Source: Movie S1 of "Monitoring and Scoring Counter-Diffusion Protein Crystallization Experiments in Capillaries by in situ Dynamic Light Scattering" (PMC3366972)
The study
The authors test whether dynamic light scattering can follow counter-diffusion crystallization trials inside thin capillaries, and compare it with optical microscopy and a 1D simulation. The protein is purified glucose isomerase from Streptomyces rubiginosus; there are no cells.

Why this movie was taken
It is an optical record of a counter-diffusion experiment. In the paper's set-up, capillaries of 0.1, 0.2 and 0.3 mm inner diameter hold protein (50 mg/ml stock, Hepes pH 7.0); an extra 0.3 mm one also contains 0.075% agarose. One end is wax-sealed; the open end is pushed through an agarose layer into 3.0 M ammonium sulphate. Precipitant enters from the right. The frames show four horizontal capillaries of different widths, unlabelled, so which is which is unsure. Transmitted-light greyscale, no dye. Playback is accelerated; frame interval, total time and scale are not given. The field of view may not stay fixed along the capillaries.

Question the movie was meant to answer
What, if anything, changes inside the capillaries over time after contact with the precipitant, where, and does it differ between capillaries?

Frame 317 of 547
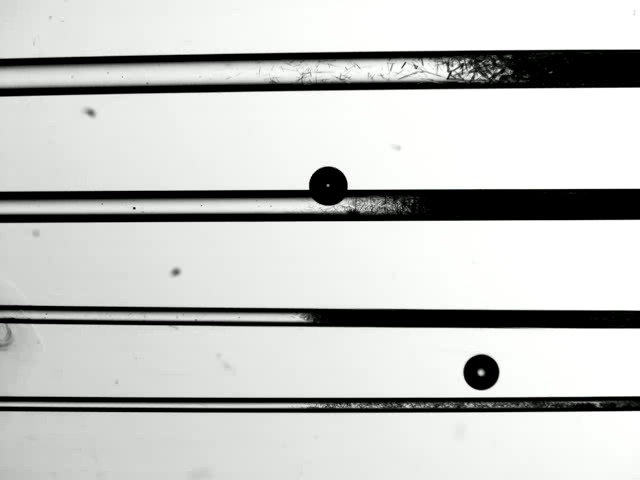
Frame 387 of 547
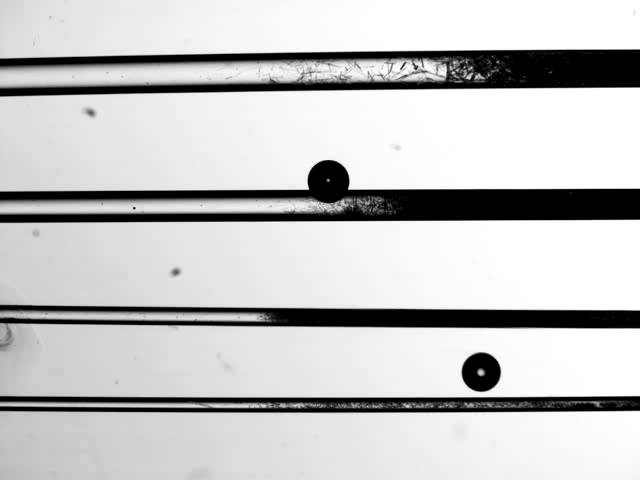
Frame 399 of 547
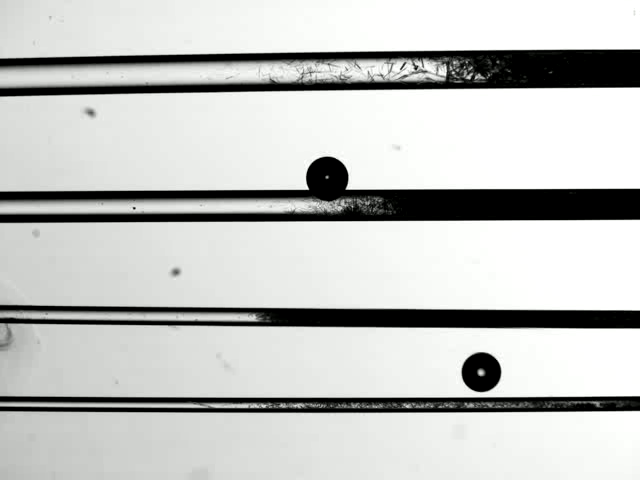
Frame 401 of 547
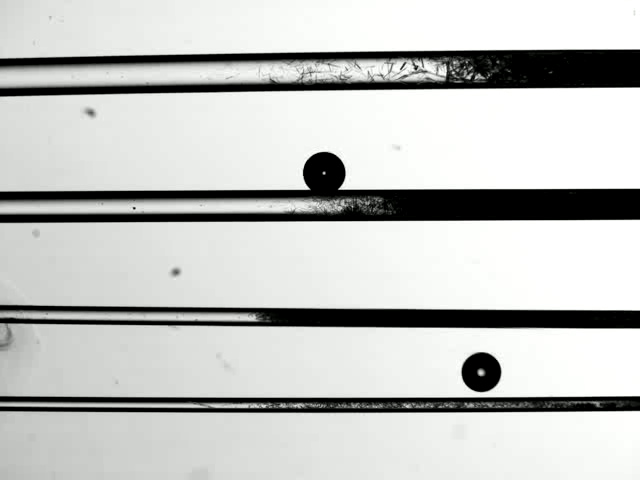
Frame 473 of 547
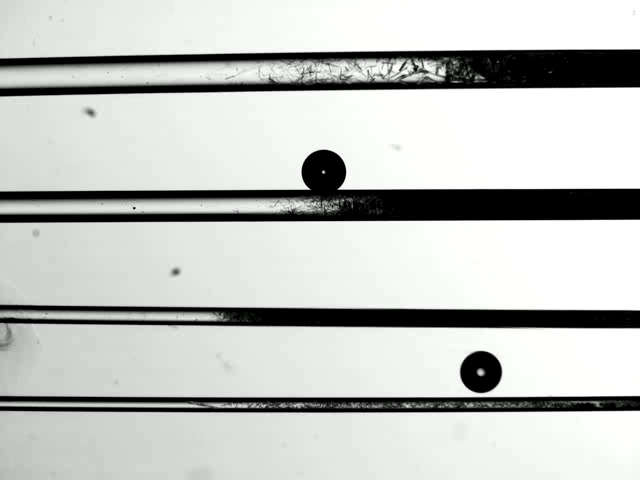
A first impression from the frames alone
Advancing fill stops at one lone growing streak. Seen: a straight streak lengthens in clear solution ahead of the fill. The fill reaches its outer end near frames 422-437 and stays there to the end, while the streak thickens and darkens. The third capillary's front keeps creeping meanwhile. Inference: a single growing object in a very small bore may deplete enough protein to halt nucleation, a one-crystal sink. Physical blockage of salt entry is an alternative, but clear lumen remains beside its deeper part.

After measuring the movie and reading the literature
Crystal front pauses at a lone crystal
In the narrowest of four tubes the advancing fill catches up with one large early crystal-like object and pauses for about 100 frames, but new objects then appear deeper in the tube, so the stop is a pause whose cause this movie cannot show.

The proposed cause cannot be tested here, and several measurements speak against it. Dissolved protein was not imaged, there are no replicates, and the paper's only other movie is a simulation. The fill paused at one of two lone streaks in one tube.

What is seen is a patchy fill advancing inward in the narrowest tube, with a lone oblique object well ahead of it. The object is just visible around frames 310-316, then lengthens at both ends and darkens. Growth makes a crystal or small bundle the natural reading, although the movie cannot prove crystallinity.

The fill reaches its mouth-side end at about frames 400-412 and then moves only a few pixels. The first reader was right about that, but not that it lasts to the end. By frame 517 new objects stand at x~63, 94 and, more faintly, 124-140, well beyond the streak, and they strengthen afterwards. The file refreshes every 12 frames, so the pause lasted roughly 95-115 frames. About 45 px just beyond the streak stay clear.

Three findings weaken the one-crystal sink. New objects formed within about 5-20 px of the growing streak on its mouth side; salt is higher there, so this does not rule out depletion on the deep side. An earlier, smaller streak 46 px ahead of the fill was overrun without a halt. The top, wide tube, full of needles and without a single dominant crystal, shows a similar pause and later deeper needles. By eye, tubes 1, 2 and 4 advance in jumps, three of four; tube 3, also narrow, creeps steadily, so jumping is not universal. Complete blockage of salt is unlikely because objects form deeper later.

All the paper's figures were viewed. None shows this crystal. Figure 3 does plot a stepped furthest-crystal curve, and the text says crystallisation deep in the tube occurs at lower supersaturation, too weak to outpace protein resupply. A single crystal in a narrow capillary governing its surroundings without new nucleation is already described for transthyretin, and pauses followed by deeper bands for Toll receptor.

My reading is a real object and a real but temporary pause, most simply explained by sparse, chance nucleation as supersaturation builds more slowly with depth. That cause is inferred. A local depletion effect on the deep side remains possible; protein absorbance imaging in replicate tubes would decide.

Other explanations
1. One-crystal sink (reader's idea). The tests it needs, protein mapping around the streak and replicate tubes, cannot be run here. For: no new object within ~45 px of the deep tip up to 547; the streak keeps darkening during the pause; a similar idea is published. Against: new objects formed at x~221-236, within about 5-20 px of the growing streak's mouth-side end (~215), at frames ~377-412, when it was already large; nucleation resumes deeper; the other lone streak did not halt the fill (pause at 1 of 2; that one was smaller, peak darkening 23-56 before engulfment versus about 86-106 when the fill reached the late one); tube 1 pauses without a lone crystal. Salt is higher on the mouth side, so near-side nucleation does not exclude depletion on the deep side. About 18% as main cause.
2. Physical obstruction of salt entry. For: the streak spans much of the visible bore. Against: bright lumen remains beside it and objects form deeper later. About 7%.
3. Codec, focus or drift artefact. The 12-frame refresh quantises onsets, but growth persists over 230 frames with no view shift. About 3%.
4. Pre-existing fibre or dust. Not visible before about frame 300; grows at both ends. Under 2%.

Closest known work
Nearest: PMC11798515 (opened), transthyretin counter-diffusion. Crystal number falls and size rises along the tube; in 0.2 mm capillaries a single crystal grows into a rod, and growth is assumed to be regulated by the rod, with salt passage too slow to trigger new nucleation. Same: one crystal in a narrow bore with nucleation quiet beyond it. Differs: another protein, bore-filling rod, no time-lapse of a front arriving, and the stated cause is slow salt passage more than protein depletion.
PMC3627410 (opened), Toll and lysozyme bands in gel: the front fades and separate bands appear further down, discussed through local loss of supersaturation. Differs: gelled, banded, other proteins and salt.
PMC3366972 (source, opened): stepped furthest-crystal curve and supersaturation discussion.
PMC3795573 (not opened, search text only): model of depletion zones.
Left as new: only one time-resolved example of a pause and restart around one glucose isomerase crystal; no new principle.

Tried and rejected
Square-root-of-time fit to the tube 4 fill edge: rejected because the edge detector stuck at the scan limit before about frame 270. 'Fill front' values for tubes 1-3 from that call share the flaw and are not used; only tube 3's leading edge after frame 300, which matches the kymograph, is cited. Tube 4 'lead' points beyond 600 px near frames 450-480 are shading or codec excursions. Onset map: contaminated by exposure changes, discarded. Texture threshold in tubes 1 and 2: locked on to fixed specks, so those tubes are by eye. Kymograph red edges in a check for tubes 2-4 are unreliable in early frames. Conversion to mm not attempted: no scale. Strict persistence threshold misses the x~94 object, which is plain by eye in checks.

